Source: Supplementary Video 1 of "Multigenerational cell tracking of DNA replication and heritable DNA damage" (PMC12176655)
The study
The authors tag two proteins at their own genes by CRISPR in human cell lines, the replication factor PCNA (with mEmerald) and the DNA damage reader 53BP1 (with mScarlet), and film single cells and their descendants for days, with and without replication stress, DNA damage or oncogenes.

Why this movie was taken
It is part of setting up the tracking method in asynchronously growing, double-tagged U-2 OS cells; the caption names no treatment. Only PCNA-mEmerald is shown, in grey; it labels nuclei and is used to follow DNA replication. 53BP1 is not displayed. Coloured lines and dots are the single-cell tracks added after tracking; the meaning of individual colours is not stated. Single panel, with a clock (hours:minutes) at top left. The methods describe single-plane widefield imaging with a 20x air objective. Frames are 30 min apart, from 00:00 to 36:00. No scale bar is visible.

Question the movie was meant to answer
Can individual cells and their descendants be followed over time from the PCNA signal alone, and what do the nuclei and their PCNA signal do meanwhile?

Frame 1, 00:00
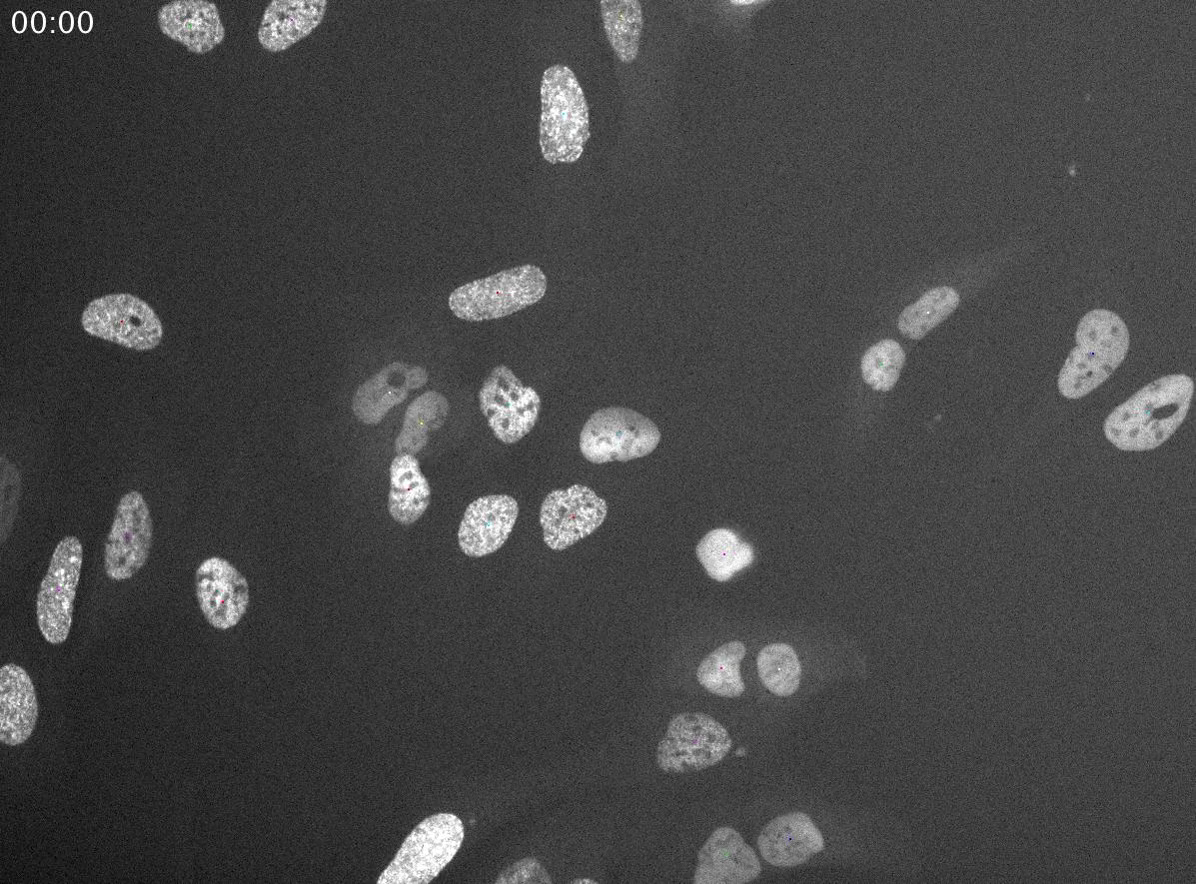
These are asynchronously growing U-2 OS osteosarcoma cells, seen through PCNA expressed from its own tagged gene. PCNA is a ring-shaped clamp that is loaded onto DNA at replication forks, where it tethers polymerases and recruits other replication factors. In other work, PCNA is diffuse through the nucleoplasm in G1 and G2, gathers into foci whose pattern changes through S phase, and spreads through the cell when the nuclear envelope breaks down at mitosis. One protein can therefore both mark the nucleus for tracking and report cell-cycle stage.

The population is already spread across the cycle. Many nuclei carry granular or speckled PCNA, consistent with ongoing replication, though single-plane widefield imaging blurs individual foci and makes substaging uncertain. Others hold smooth PCNA interrupted by dark holes, probably nucleoli, which fits G1 or G2. Several small, closely paired nuclei with even signal, some with faint surrounding cytoplasmic haze, are probably recently born sisters in G1. One compact, very bright body lacks nucleolar holes and may be a cell rounding for mitosis, although a shrunken, dying cell could look similar. Each tracked nucleus so far has only a starting dot; later divisions will test whether lineages can be followed and these stage guesses hold.

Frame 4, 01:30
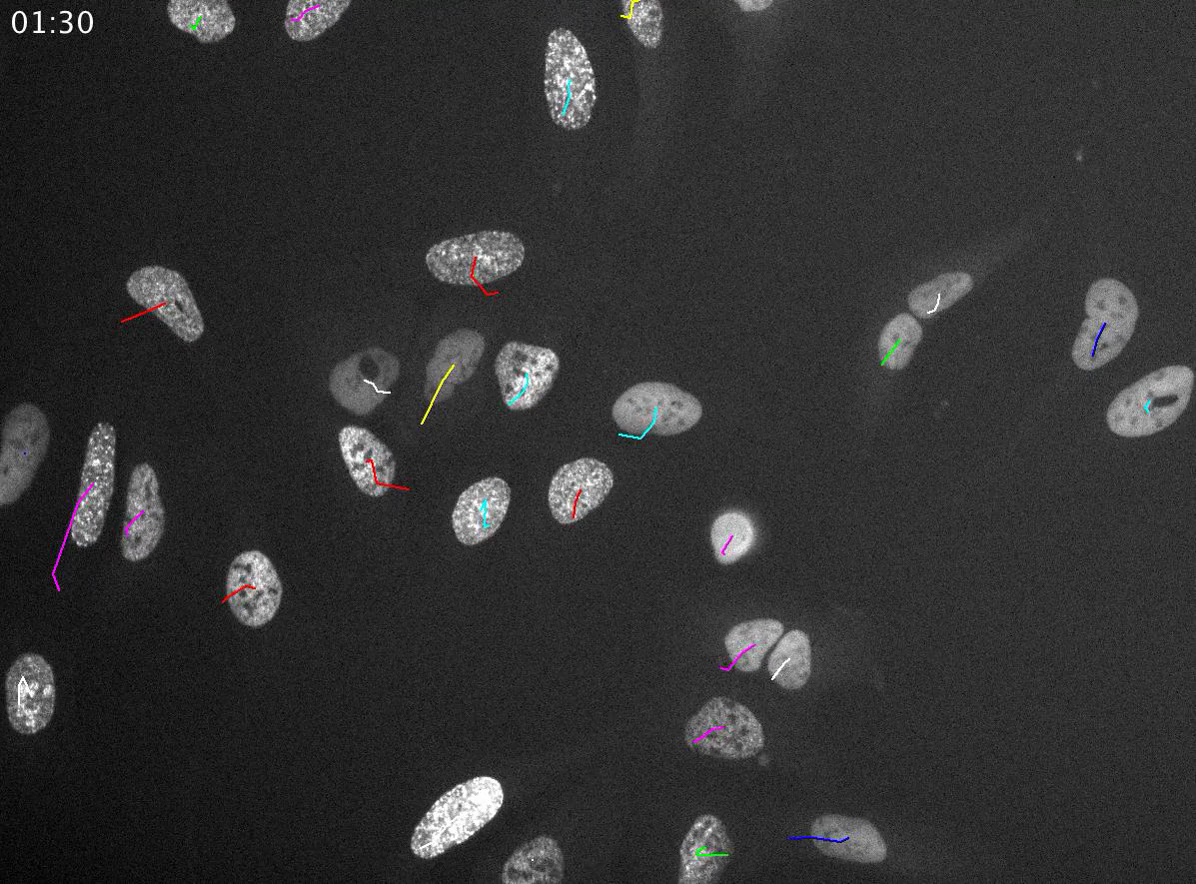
Replication continues within individual nuclei while the cells crawl, and no tracked cell has divided. The clearest change is in one nucleus of the pair at the field edge: its smooth PCNA becomes speckled by 01:00 to 01:30, as expected if clamps are being loaded at newly fired origins on entry into S phase. Its neighbour stays smooth, so if they are sisters they are not entering S together. Elsewhere, a granular nucleus gathers its PCNA into coarser patches, probably moving towards mid or late S, although a focus shift could contribute.

The small, even-signal pairs remain smooth, still compatible with G1. Two nuclei in the pair below the compact cell have broadened and drawn close together, as early G1 nuclei may do while their cells spread.

The compact bright cell changes from angular to bilobed to rounder without producing separated daughters. That weakens a routine, brief mitosis; delayed mitosis or a dying cell remains possible. The longest tracks mark cell migration, with identity retained between frames.

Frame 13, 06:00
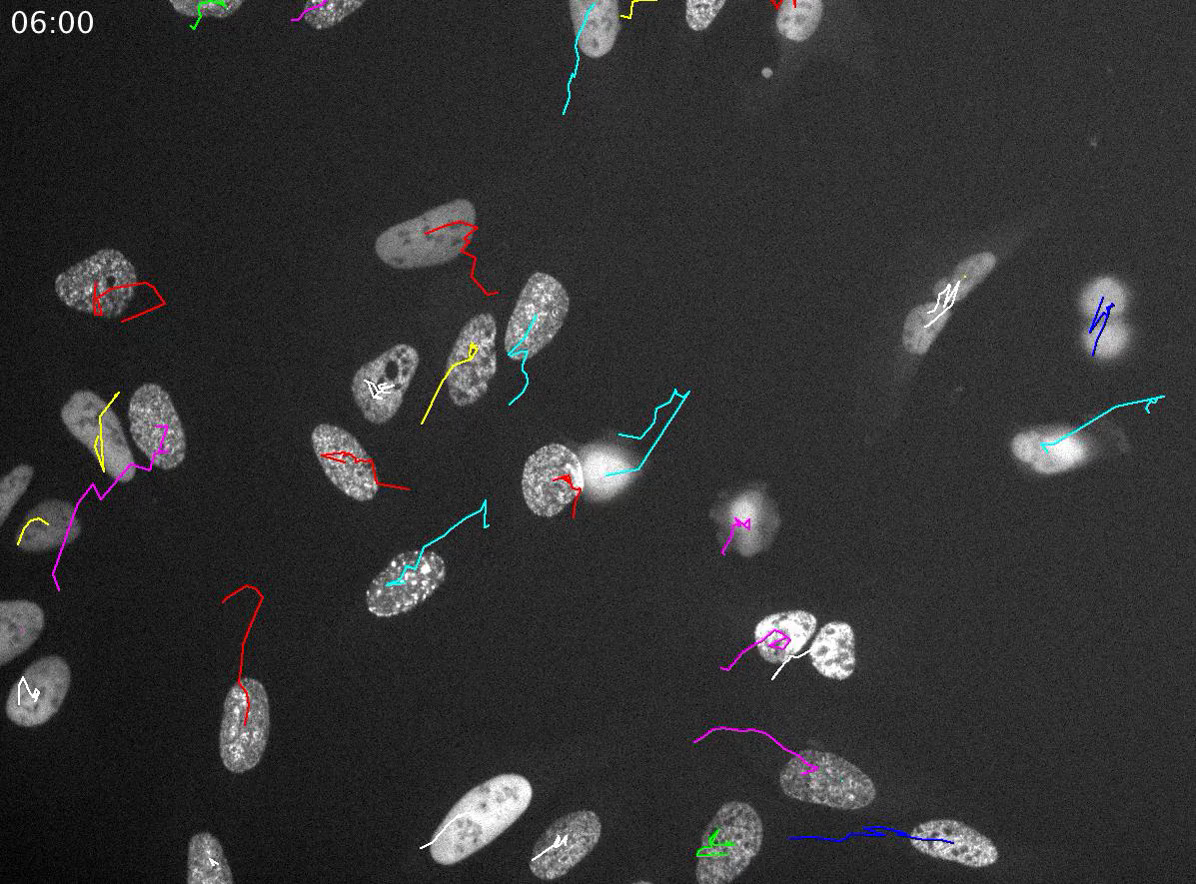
Cells now pass through all three transitions that PCNA can report. Several finish replication: in one, granular PCNA condenses into a few bright late-S foci by 04:30, then disperses by 05:00, as expected when the last clamps unload and G2 begins. Others enter S: the close pair below the compact cell turns granular and brighter, one nucleus at 03:30 and the other at 04:00. This supports the earlier G1 call and suggests sisters with similar timing.

Three smooth, probably G2 nuclei enter mitosis. In two, PCNA floods still-elongated cells at 05:00, showing that the nuclear envelope has opened before rounding is complete. One of these is double-bodied by 06:00, while the third rounds by 04:30 and splits by 05:00.

From 04:00 the compact cell spreads a dimmer, ragged margin around its bright core and remains undivided. A routine mitosis is therefore unlikely, but respreading after a stalled division and blebbing before death look alike here.

Tracked identity is not always retained: one long track apparently jumps to a neighbouring nucleus around 03:00, and two touching nuclei come to share one track.

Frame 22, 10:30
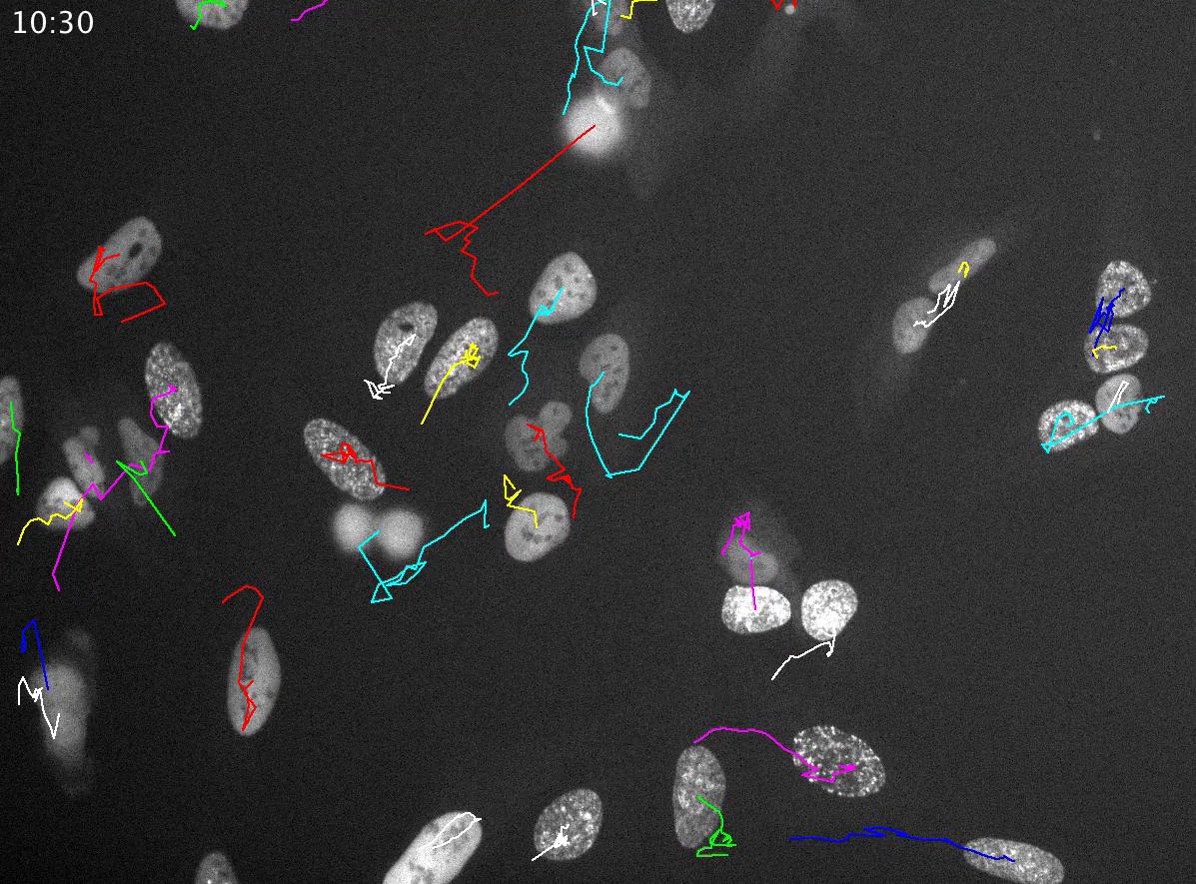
Tracked cells now link the end of replication to division. In the nucleus below the central cluster, late-S foci present at 06:00 have dispersed by 07:00. PCNA stays smooth until the cell rounds by 10:00 and forms two bodies by 10:30, giving a G2 of roughly 3 to 3.5 h. Other nuclei also pass from coarse foci to smooth PCNA, entering G2 at different times, and at least four more cells round and divide between 07:30 and 10:30.

The rounded cell at the centre divides by 07:00 into dim, smooth G1-like nuclei. One remains lobed through 10:30, probably from chromosome missegregation or faulty envelope reassembly. The pair already double-bodied at 06:00 becomes speckled by 10:00 to 10:30, suggesting S entry after a short G1 of roughly 4 h.

The compact cell respreads around a visible nucleus, so it survives; prolonged mitosis with failed division is plausible, but so is an interphase cell that had rounded up. Its track then jumps to a bright neighbour, while the central S-phase nucleus loses its track to the lobed daughter, so crowding still breaks lineages.

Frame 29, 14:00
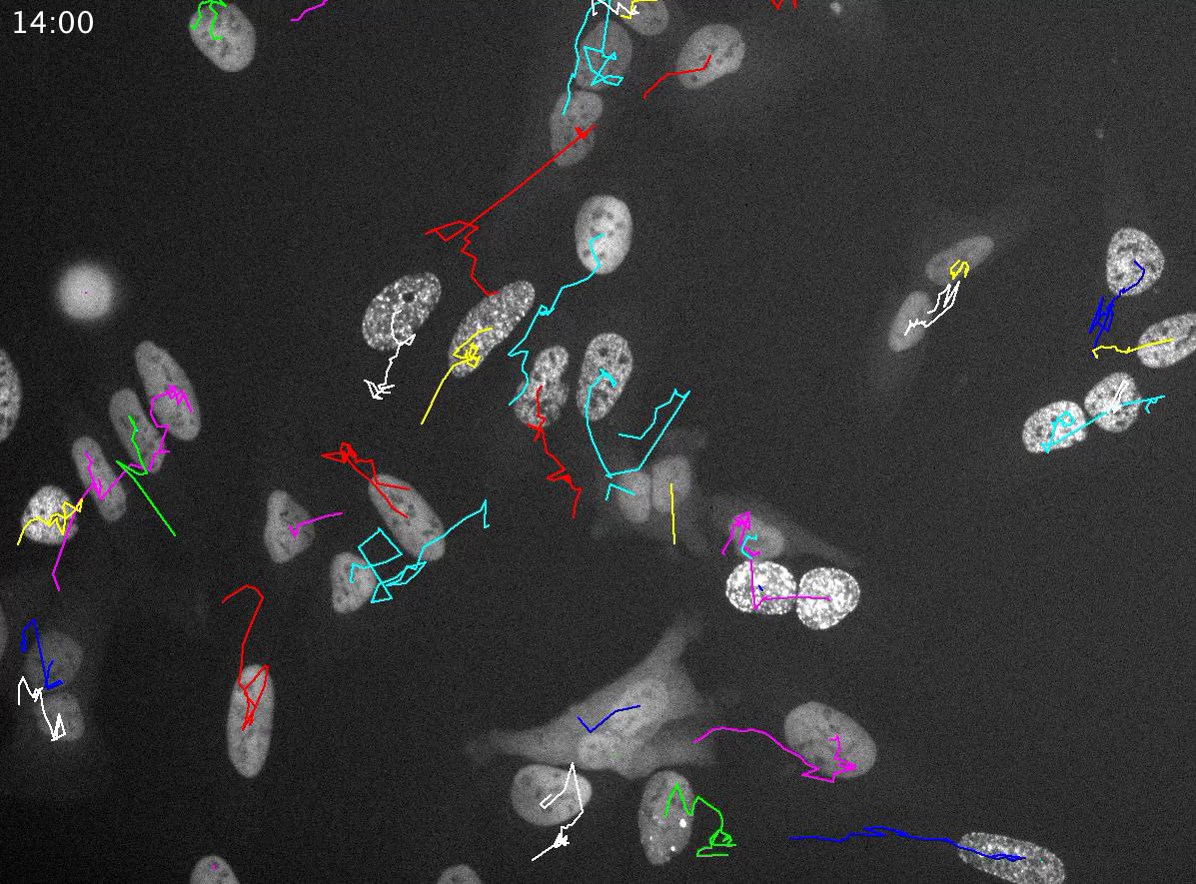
Cells finish S phase, divide and re-enter S within these 3.5 h. Four granular nuclei become smooth at different times. In one near the centre, coarse late-S foci at 12:00 are gone by 13:00, as expected once the last clamps unload and G2 begins.

The smooth nucleus below the lobed daughter releases PCNA through a still-elongated cell by 13:00. The cell separates by 13:30, and two nuclei hold PCNA again by 14:00, so envelope reassembly and import are quick. The brightest edge cell probably rounds by 11:30 and is two-lobed by 12:00, but PCNA then fills one broad mass, and at 14:00 two nuclei seem to share PCNA-rich cytoplasm: failed cytokinesis or overlapping daughters.

The lobed nucleus becomes speckled by 12:00, close to its probable sister, so its defect did not block S entry. Its G1 of about 5 h is close to the roughly 4 h of the earlier daughters, so short G1 phases may be usual in these cells.

The bright pair remains granular about 10 h after S entry, but one track jumps between them.

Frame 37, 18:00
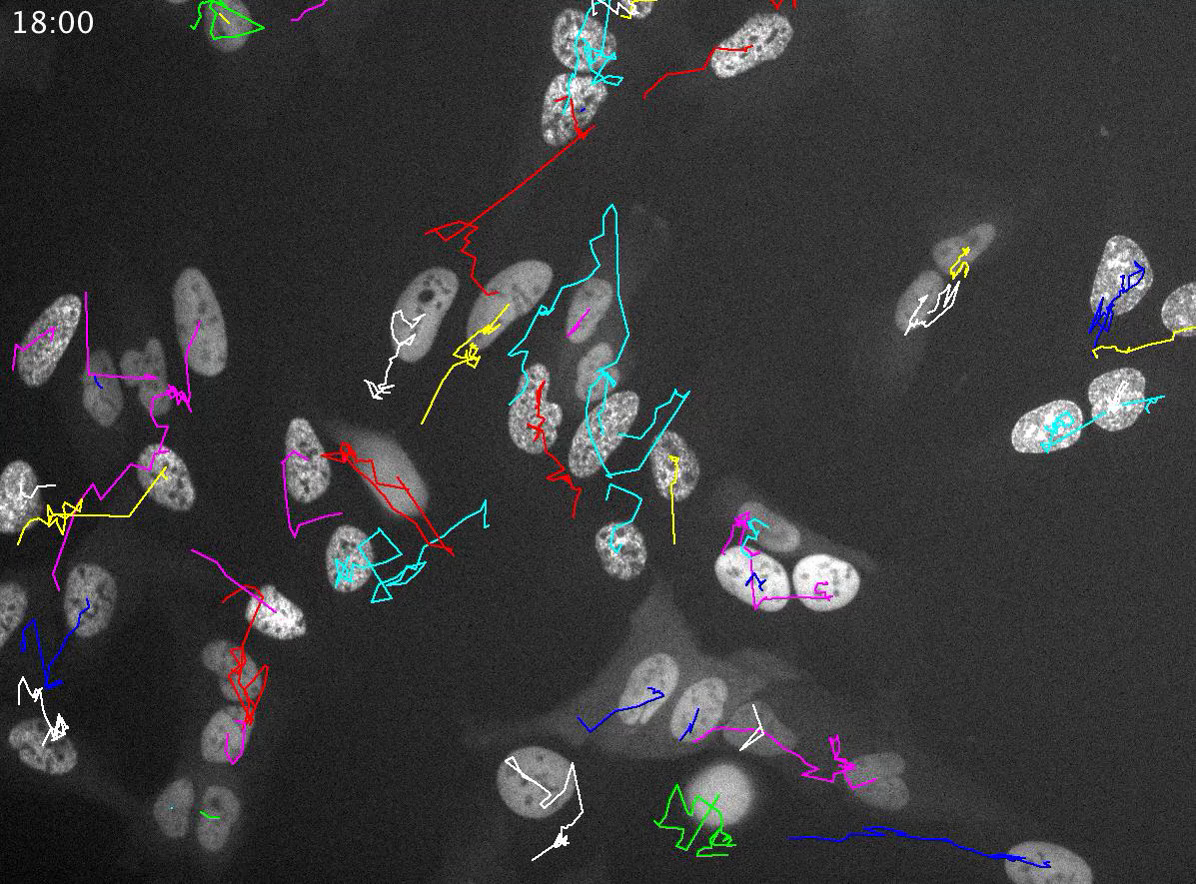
Many cells now pass through mitosis while their neighbours start or finish replication. The nucleus near the lower edge loses its last late-S foci by about 14:30 and rounds by 18:00, a second case of roughly 3.5 h in G2. The round cell on the left splits by 14:30 into daughters with dim, lobed nuclei, perhaps from missegregation or incomplete nuclear reshaping. Several other smooth nuclei divide, and one has just released PCNA through a still-elongated cell.

The sisters born at 13:30 become granular by 18:00, again giving a G1 of about 4 to 4.5 h. The bright pair turns smooth about an hour apart, one nucleus by 15:00 and the other by 16:00, ending S phases of roughly 11.5 to 12 h. Such similar lengths probably arise because sisters inherit similar regulators.

The two nuclei in PCNA-rich cytoplasm remain side by side, favouring failed cytokinesis, though no cell boundary is visible. The narrow pair near the right stays dim and smooth, suggesting prolonged G1 or quiescence. One left-hand track jumps to a neighbour, breaking lineage continuity.

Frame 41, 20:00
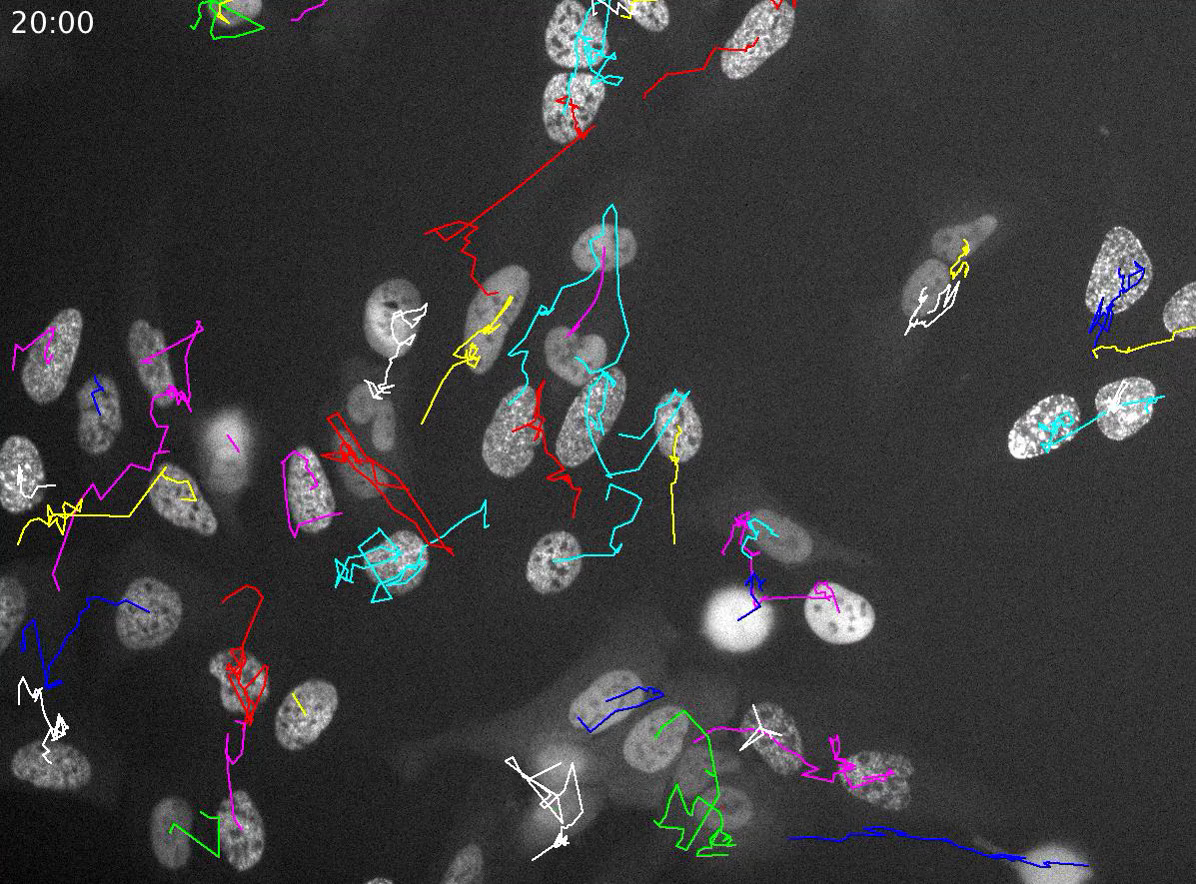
A wave of G2 cells reaches mitosis, and the bright sisters drift further apart. The one that finished S phase first, by 15:00, has rounded with PCNA throughout the cell by 20:00, about 5 h into G2. Its sister, which finished by 16:00, keeps an intact, smooth nucleus. Some of the gap is therefore carried over from S phase; any extra delay would have to arise in G2, perhaps because each cell crosses its CDK1 activation threshold separately.

The elongated cell that had released PCNA by 18:00 rounds by 18:30 and re-forms nuclei by 19:30, one of them lobed. The round cell near the lower edge also yields two dim nuclei, while three other cells round up or begin dividing.

One lobed daughter born at 14:30 is now granular, consistent with S entry after roughly 5 h. The nuclei sharing PCNA-rich cytoplasm remain smooth 8 h after division, possibly a G1 delay in a binucleate cell.

The lower mitotic cell's track jumps to one of those nuclei, so division in crowded regions still breaks lineages.

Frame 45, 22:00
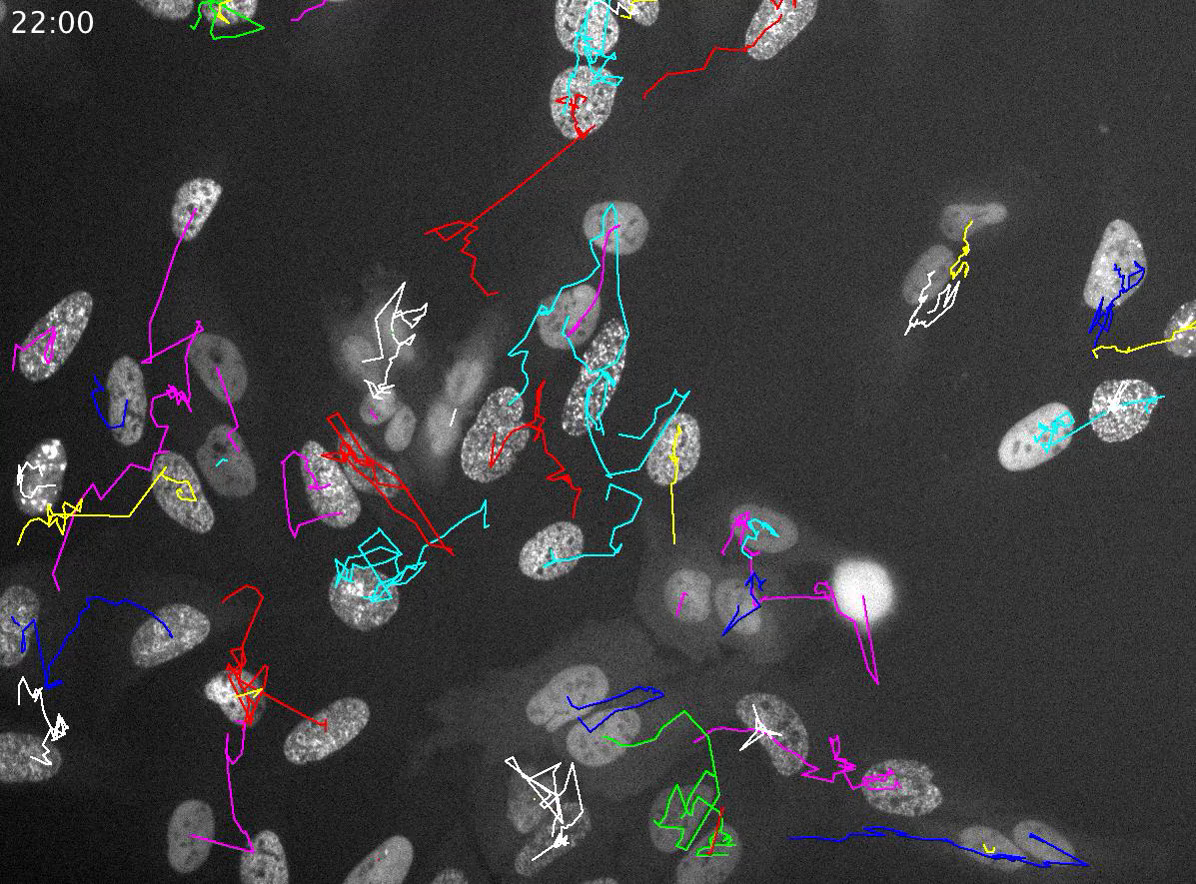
The delayed sister of the bright pair finally enters mitosis, about 2 h after the first. The first cell separates by 20:30 and has flattened daughters with re-formed nuclei by 21:30. Its sister stays nuclear until 21:30, loses much of its nucleolar contrast, and is rounded with PCNA throughout by 22:00. Their G2 lengths are therefore roughly 5 and 6 h: about half of the 2 h gap dates from S phase and only the rest from G2.

The first cell's daughters still hold obvious cytoplasmic PCNA at 22:00, probably because a large pool takes time to re-import.

Near the centre, an elongated cell releases PCNA by 21:00, rounds by 21:30 and forms two bodies by 22:00, while its neighbour also rounds and divides. In the right-hand pair, one nucleus turns smooth as late-S foci disappear, whereas the other remains granular. The lobed nucleus re-formed at 19:30 still looks like two rounded lobes at 22:00, so slow reshaping and missegregation both remain possible.

After the bright cell's division, one daughter keeps the track and the other starts a new one, so both can be followed.

